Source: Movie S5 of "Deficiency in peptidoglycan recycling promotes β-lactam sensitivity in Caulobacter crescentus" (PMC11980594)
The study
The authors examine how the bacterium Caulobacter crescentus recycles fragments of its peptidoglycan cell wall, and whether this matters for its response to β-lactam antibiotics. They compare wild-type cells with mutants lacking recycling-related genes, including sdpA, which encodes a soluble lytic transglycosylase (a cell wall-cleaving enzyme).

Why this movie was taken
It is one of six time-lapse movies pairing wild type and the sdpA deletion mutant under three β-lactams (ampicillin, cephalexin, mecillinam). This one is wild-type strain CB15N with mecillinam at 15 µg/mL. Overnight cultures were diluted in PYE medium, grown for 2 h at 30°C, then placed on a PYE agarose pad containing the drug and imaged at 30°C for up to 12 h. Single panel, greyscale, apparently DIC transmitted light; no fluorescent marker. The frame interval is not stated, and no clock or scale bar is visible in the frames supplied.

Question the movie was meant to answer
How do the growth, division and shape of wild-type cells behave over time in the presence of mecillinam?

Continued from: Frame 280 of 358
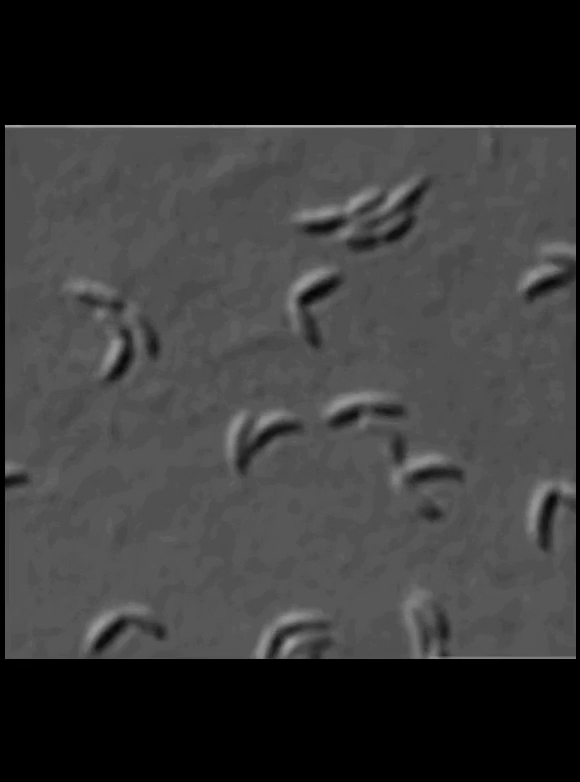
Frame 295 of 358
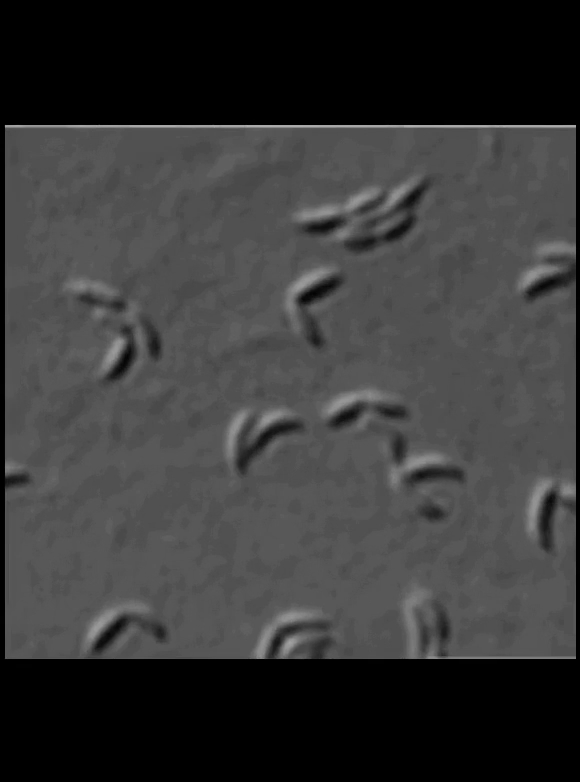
The daughters of earlier divisions are now constricting in turn, so the cells are probably entering a second round of division under mecillinam. The central arc's flatter daughter has gone from a gentle bow with a break to two straighter segments meeting at an angle, the same sequence that preceded separation in the first round. This strengthens the frame 252 suggestion of a new constriction. Only one image step separates the two states, so the small accompanying gain in length does not show that elongation is being held back.

The left cell's lower daughter shows a wider break near its upper end, probably another division site, though its orientation in DIC could exaggerate the gap. The lower crescent at the right edge now has a gap at its bend, a sign that it too is close to separating. The upper right-edge pair and the left-of-centre pair are parted by clearer clefts, supporting those divisions. The short central cell's lower arm swings slightly further out but stays joined. No cell is clearly bulging or newly lysed.

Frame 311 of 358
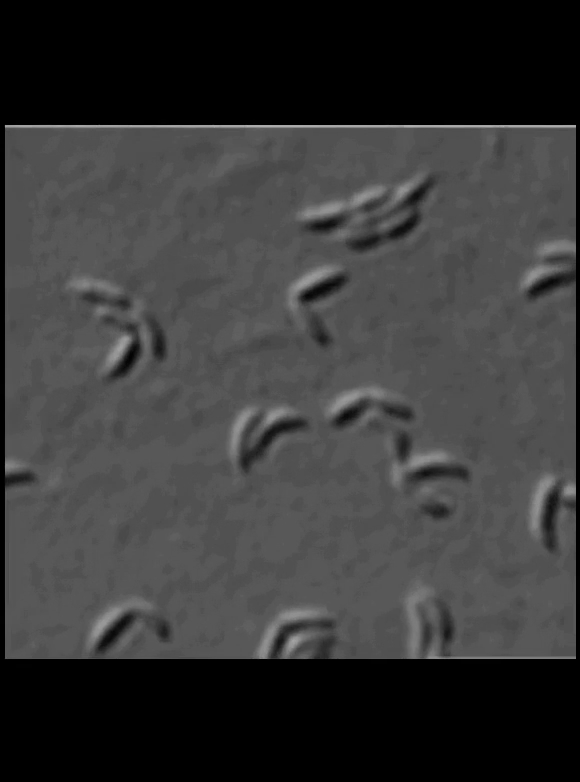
At least one daughter is going further into a second round of division, and another first-round division has finished, so septal wall building and cutting still work under mecillinam. The upper end of the left cell's lower daughter, beyond the break noted earlier, has swung away and now lies as a short segment beneath the upper daughter. That swing makes the break a real division site rather than only a DIC effect, though the two pieces may still be hinged at their meeting point. At the right edge, one arm of the lower crescent now meets the side of the other below its tip, the same slipped arrangement seen in the left-of-centre pair, so that cell has apparently divided. Both changes fell within a single image step, so their speed cannot be judged.

The longer cell at the lower edge has a sharper corner, and the curved daughter in the left-of-centre pair bends more distinctly, possibly at new constrictions. The short central cell remains joined. No cell is clearly bulging or newly lysed.

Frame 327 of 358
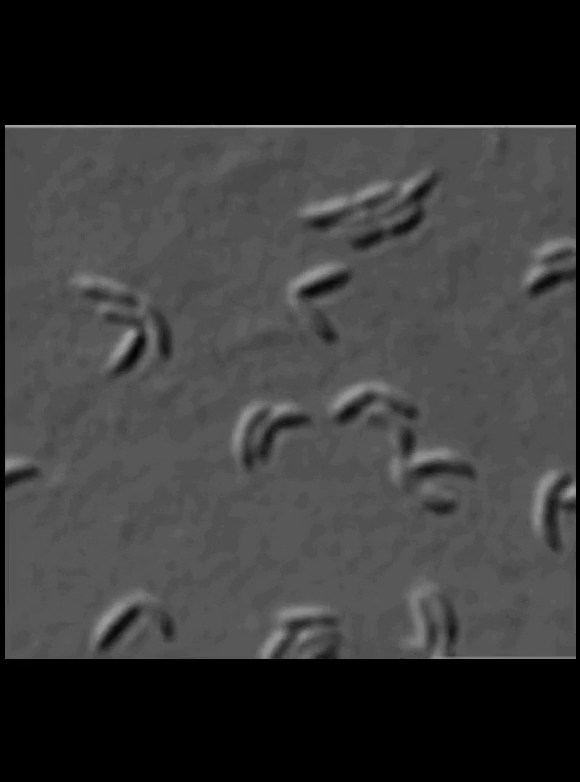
The cells are still completing divisions, so septal closure and wall cutting continue. The longer cell at the lower edge, which had only sharpened to an angle, has apparently divided: its upper arm is now a separate straight rod, and the lower arm ends beneath it instead of running round the bend. In the upper cluster, a clearer gap parts the two short segments of the lower member, so they have probably separated too.

In the left-of-centre pair, the bent daughter's lower end has come away from its sister's side, leaving the two nearly parallel, while its own bend has sharpened. Slight growth or a slip against the pad could move it, and the sharper bend supports a second constriction. The short central cell's lower arm fades more at the junction, but separation remains uncertain.

Widths stay fairly even without clear new lysis. Lengthening over these two image steps is small, but the area outlined by cells in full view is now about 1.8 times that at the start, so growth has kept pace with the repeated divisions.

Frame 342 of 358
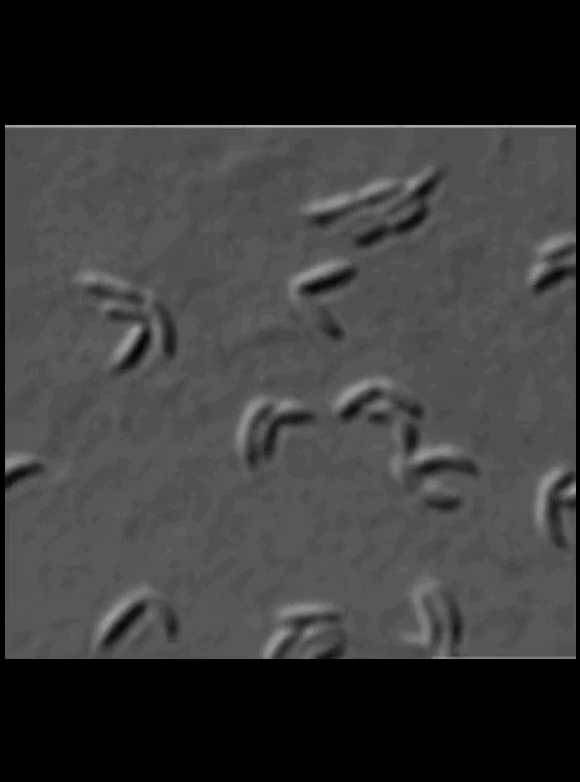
The cells are still adding wall and nearing further divisions. After allowing for the shared drift, the short central cell's lower arm has moved slightly outward, and the lower-left crescent's right arm reaches a little further down. Neither cell has clearly separated at its bend. The two daughters of the lower crescent at the right edge stand more clearly apart, one meeting the other's side, which supports their earlier separation.

Beneath the angled daughter from the central arc, a faint streak has become distinct. It lies where the steeper sister's near end came to rest after the arc parted, so it is probably that end growing out or coming into focus rather than a new division. In the upper cluster, the left member's segments have swung into line and its gap is less obvious, making its separation uncertain.

Outlines and widths hold, without clear new lysis, so surviving wall synthesis still maintains the envelope as the cells grow.

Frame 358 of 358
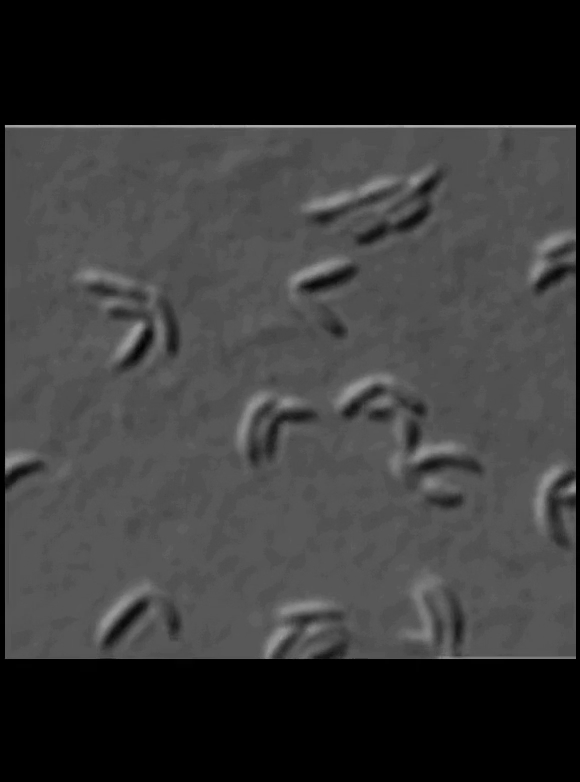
The cells end the movie intact, with no new separation in this last image update. Most of the movement is shared drift. The streak beneath the angled daughter from the central arc is slightly clearer and is probably the steeper sister's growing end, though this is not certain, and the short central cell is still not convincingly divided.

Across the movie's 24 image steps these wild-type cells roughly doubled their outlined area, constricted, and released daughters in several lineages, some of which began constricting again. Septal synthesis and wall cutting therefore continued under mecillinam, and side-wall growth went on too, with width in the measurable rods changing by no more than about 7%. If images are about 10 min apart, as the companion movies suggest, this is about 4 h rather than 12. Growth may still be slower than without drug, but pad conditions could also slow it, and only an untreated control could separate them. BlaA, residual PBP2 activity or wall recycling might explain the tolerance; this movie cannot choose between them.

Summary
Wild-type *Caulobacter* cells kept growing and dividing on mecillinam with intact envelopes. Growth needs new peptidoglycan: the MreB-guided complex containing PBP2, mecillinam's expected target, inserts it along the length, FtsZ-directed enzymes build it at the division site, and hydrolases cut the shared wall between daughters.

From smooth crescents at frame 1, cells lengthened steadily and became angular near midcell by frames 101–146. Apparent separations began at frame 147 in the left cell, followed by the left-of-centre crescent (207), the upper right-edge cell and central arc (252), the crescent right of centre (by 280), the lower right-edge crescent (by 311) and the longer lower-edge cell (by 327). Some daughters were constricting again from about frames 252–295.

Growth was substantial. The area outlined by cells in full view doubled over the movie, and the short central cell was already half again its starting length by frame 192, before it folded.

Each image is held for about 15 frames, giving 25 images. The cephalexin and mutant mecillinam movies hold about 71 each. If those cover the 12 h, images are about 10 min apart, this movie covers about 4 h, and the first separation falls near 1.7 h. If the 25 images themselves span 12 h, the times are three times longer. Growth per image here (nearly 3% in area) matches the cephalexin movie, which favours the shorter span without proving it.

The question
Partly answered. Wild-type cells elongate, constrict and divide in 15 µg/mL mecillinam while keeping rod shape and width: measured rods changed by no more than about 7% across the movie. In other work, ten times more mecillinam widened *Caulobacter* cells but left FtsZ-dependent midcell elongation running [PMC8429850]. Frames 1, 101 and 192 show lengthening and sharpening bends; frames 147, 207, 252, 311 and 327 show separations; frame 358 shows intact cells without clear bulging or lysis. Under ampicillin, the companion wild-type movie does show swollen, pale cells late on, so such damage can be seen with this kind of imaging.

The movie cannot give growth rates without a clock, nor show whether mecillinam slowed growth without an untreated control. At 10 min per image, area doubles in about 4 h, slower than untreated cells perfused with PYE at 31°C, whose length time constant of 125 min means doubling in about 87 min [PMC4894450], but pads and perfusion differ. Nor can it show whether BlaA, residual PBP2 activity or recycling explains tolerance, or what SdpA contributes. In the paired mutant movie, pale or lumpy cells are present from the first frame and some crescents hardly lengthen, so it suggests a worse response but does not show one starting from healthy cells.

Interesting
1. Dividing cells fold into a V before separating, clearest in the short central cell (frames 192–358). The last septal link may act as a hinge, perhaps because cutting is uneven or the pad resists extension. The same folding appears under ampicillin in wild type and in the sdpA mutant, so neither mecillinam nor SdpA is required for it. Its cause is uncertain. Image with a membrane dye and fluorescent FtsZ, with and without drug, on pads of different stiffness.

2. Sisters may differ in timing. By frame 358 one left-of-centre daughter is sharply bent, while the other remains a smooth curve. From other work, stalked daughters re-enter the cycle before swarmers, which could explain this. Confidence is low to moderate. Track lineages with a stalked-pole marker and FtsZ.

3. Some daughters look straighter than their mothers, as in the short central and lower-left cells at frame 358. Curvature could be weakening through altered wall insertion or crescentin function, but half of an arc naturally looks straighter. Confidence is low. Measure curvature at matched lengths in treated and untreated cells, with labelled crescentin.

